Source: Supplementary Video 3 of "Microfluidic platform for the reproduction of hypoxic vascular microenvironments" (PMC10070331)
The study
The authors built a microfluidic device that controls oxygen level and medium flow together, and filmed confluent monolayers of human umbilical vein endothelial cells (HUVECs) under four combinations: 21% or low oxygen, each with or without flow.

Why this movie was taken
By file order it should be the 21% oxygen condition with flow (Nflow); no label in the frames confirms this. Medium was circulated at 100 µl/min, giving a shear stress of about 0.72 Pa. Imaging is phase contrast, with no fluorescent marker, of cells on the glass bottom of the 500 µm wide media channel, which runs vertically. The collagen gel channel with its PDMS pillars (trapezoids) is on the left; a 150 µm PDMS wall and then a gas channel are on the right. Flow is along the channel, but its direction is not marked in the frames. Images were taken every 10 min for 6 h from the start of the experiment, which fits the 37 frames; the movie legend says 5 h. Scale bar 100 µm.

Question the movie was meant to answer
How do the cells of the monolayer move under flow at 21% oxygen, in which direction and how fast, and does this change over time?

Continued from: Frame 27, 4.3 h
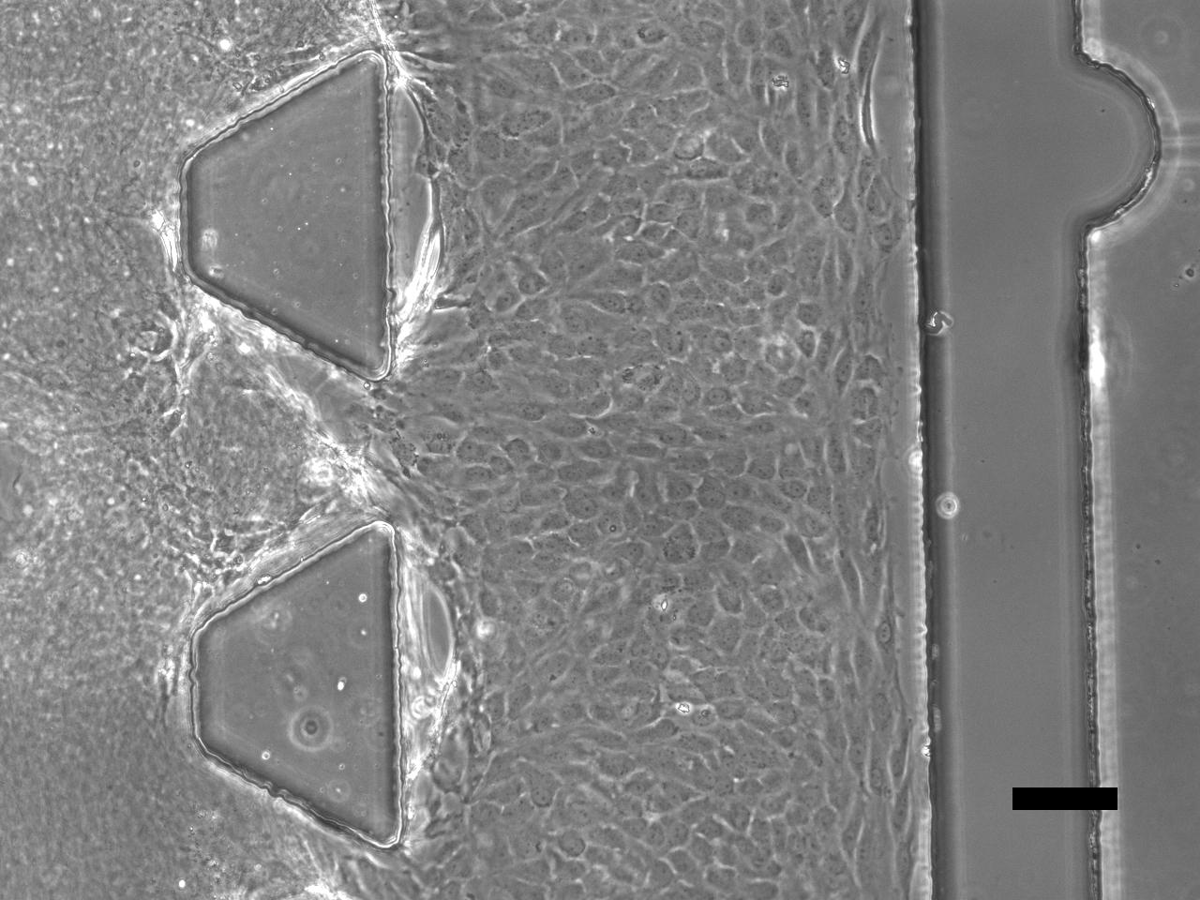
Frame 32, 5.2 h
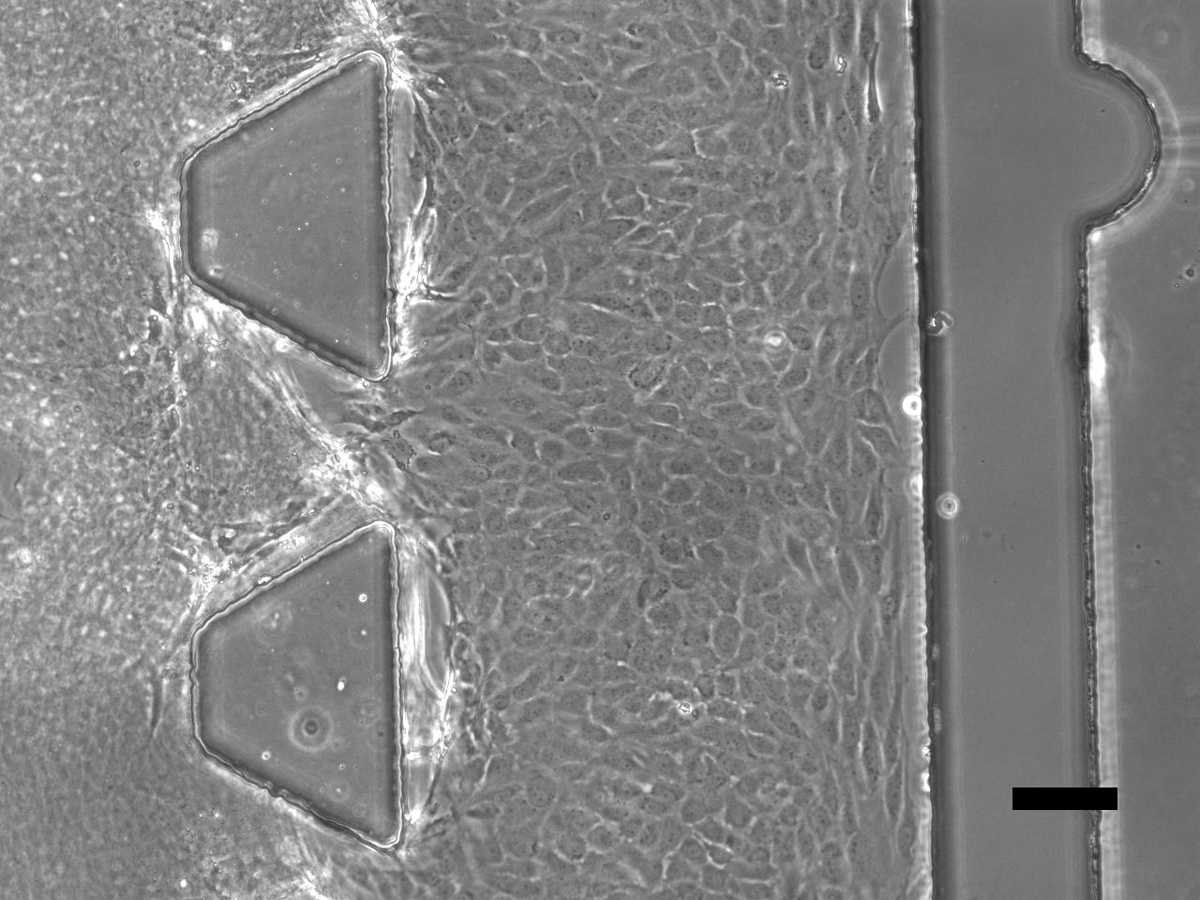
The endothelial sheet is repairing and tensioning its margins while it continues its slow creep toward the gel, about 2 µm/h, with essentially none along the channel. The cell that had dimmed into a broad patch level with the upper pillar's lower corner becomes a compact, refractile body again from about 4.7 h, smaller than before, and stays bright, shifting only about 10 µm overall. Any respreading therefore did not last; fluctuating adhesion is possible, but shrinkage after blebbing also fits a dying cell.

Beside the upper pillar, the bright band moves another 15 µm or so toward the pillar and cells of normal cobblestone shape take up the space behind it. Strands also fill part of the lens-shaped gap beside the lower pillar. Cells advancing over the gap, or drawing its edges together, would close it like this. At the PDMS wall, a further contact now reaches the wall level with the upper pillar's lower part, leaving two short arcs on either side, and much of the former strip is covered, as expected if the margin is re-anchoring and respreading. A round cell appears at the wall by 4.8 h and stays, probably having settled.

Mid-channel cells remain cobblestone, with a weak axis across the channel. No flow alignment is evident.

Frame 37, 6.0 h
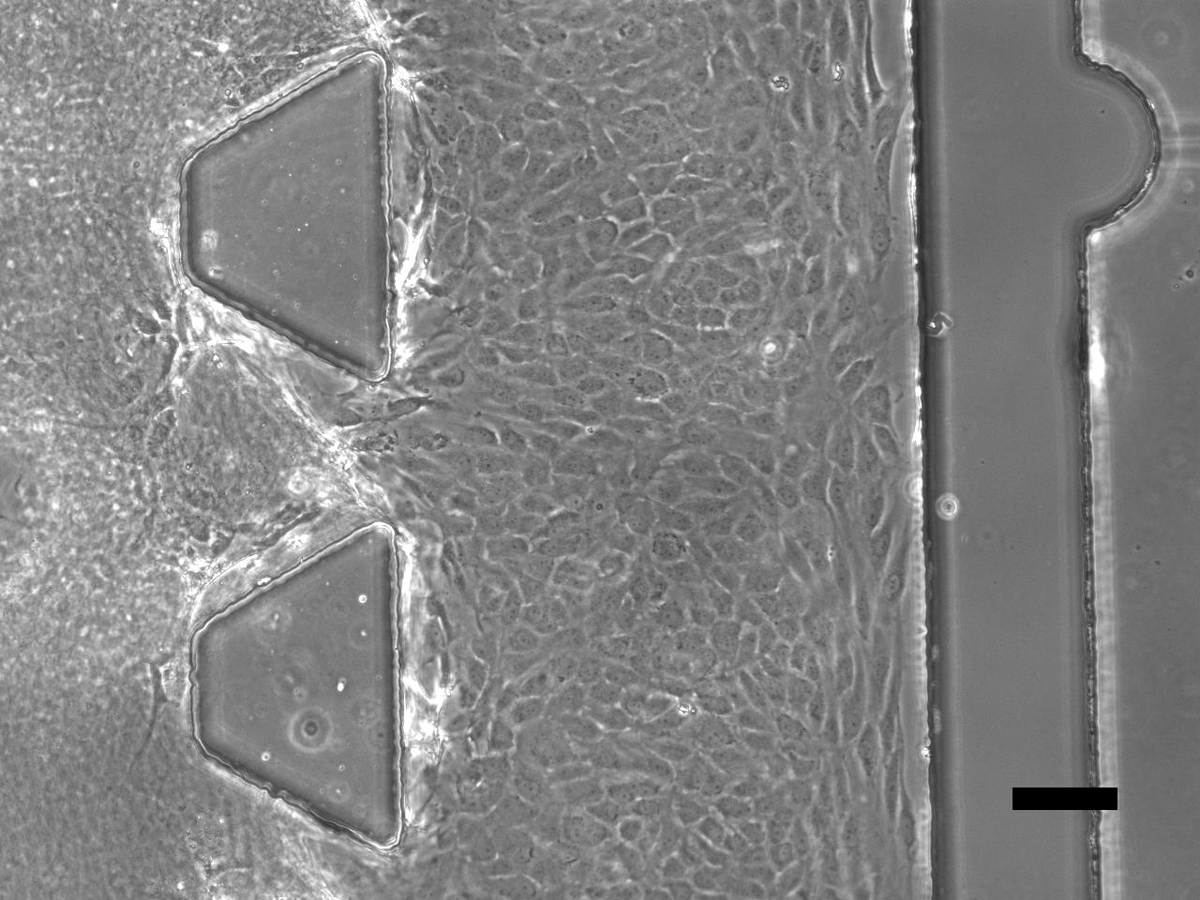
The endothelial cells' clearest activity is at the gel side, where they extend into the mouth of the pillar gap as the sheet keeps creeping that way at about 2 µm/h. A cell there, jagged at 5.2 h, draws out by about 5.7 h into a dark spindle roughly 80 µm long across the channel, and a second dark, ragged cell lies beside it. Such polarised stretching probably couples Rac-driven protrusion to traction at the front. Branched outlines behind the upper pillar and a cell outline along the lower pillar's far face are present too, but both were there hours earlier, so they do not show new gel invasion. Beside the lower pillar, the strands close most of the lens-shaped gap by 6.0 h.

At the PDMS wall, the round cell is lost, and slender cells fill most of the lower part of the former strip, leaving only short arcs higher up, which favours re-spreading of the margin. The refractile body level with the upper pillar's lower corner persists, shifting about 10 µm.

Mid-channel cells have not aligned with flow; their weak axis is across the channel. The movement I can measure in this last interval is toward the gel, less than 2 µm in 50 min, with no clear drift along the channel.

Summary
The endothelial monolayer held together for 6 h while it crept slowly as a sheet and repaired its margins. Known systems for this are cadherin junctions balancing neighbour-to-neighbour pull and integrins balancing pull on the substrate, with shear sensors able to add a direction. At 0.0 h mid-channel cells were cobblestone and domed; by 1.3 h they looked flatter and stayed so. The bare strip along the PDMS wall, present from 0.0 h, became smooth-edged by 1.3 h, was bridged from about 2.3 h and was largely refilled by 6.0 h. A lens-shaped gap beside the lower pillar opened by 1.3 h, grew to about 90 µm long at 4.3 h and mostly closed by 6.0 h. From about 1.8 h, cells facing the pillar gap lay across the channel. Between 2.7 and 6.0 h, the margin beside the upper pillar drew toward its face and cells filled in behind. Several round cells crept, faded or disappeared, and two dark, granular bodies broke up at 3.5–4.3 h, probably dying cells. No flow alignment appeared.

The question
The movie gives a speed and direction, but not upstream or downstream. Measured by image correlation, with stage drift removed, the sheet first moved along the channel toward the top of the field, at about 5 µm/h in the first 40 min, slowing to 1–2 µm/h by 1.3 h and to no steady drift after about 1.8 h (about 4 µm in all). From about 0.5 h it moved across the channel toward the gel at 1.5–2 µm/h, steadily to the end, about 10 µm in total; roughly two thirds of places in the sheet shared this direction. Local speed, whatever the heading, fell from about 8 to about 5 µm/h and then held, so most motion was local shuffling. The two no-flow movies show local speeds of about 5–6 µm/h, neither the strong early drift nor the sustained gelward creep. The low-oxygen flow movie, by file order, also starts along the channel at about 5 µm/h and slows, but shows little gelward creep. Flow may therefore start the early drift, but settling of temperature and focus is a rival cause, and each condition is one movie.

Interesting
First, the early drift along the channel appears in both flow movies and fades faster here (gone by about 1.8 h) than in low oxygen. If flow causes it, oxygen may prolong the response. I am fairly sure of the movement, not of its cause. Reversing the flow and starting it after an hour of imaging would test it.

Second, the sheet creeps toward the gel and cells near the gap orient across the channel (1.8–6.0 h). Tension at the gel side or flow leaking into the gel may outweigh 0.72 Pa shear. I am fairly sure of the creep and moderately sure of the orientation. A stiffer gel, blebbistatin and beads in the collagen would separate these.

Third, taut, lens-shaped gaps open and close beside the lower pillar and the PDMS wall (0.0–6.0 h). The low-oxygen flow movie shows similar bows along a wall without collagen, so they probably reflect tension between anchor points rather than gel contraction. I am fairly sure they open and close; imaging F-actin and paxillin would test why.

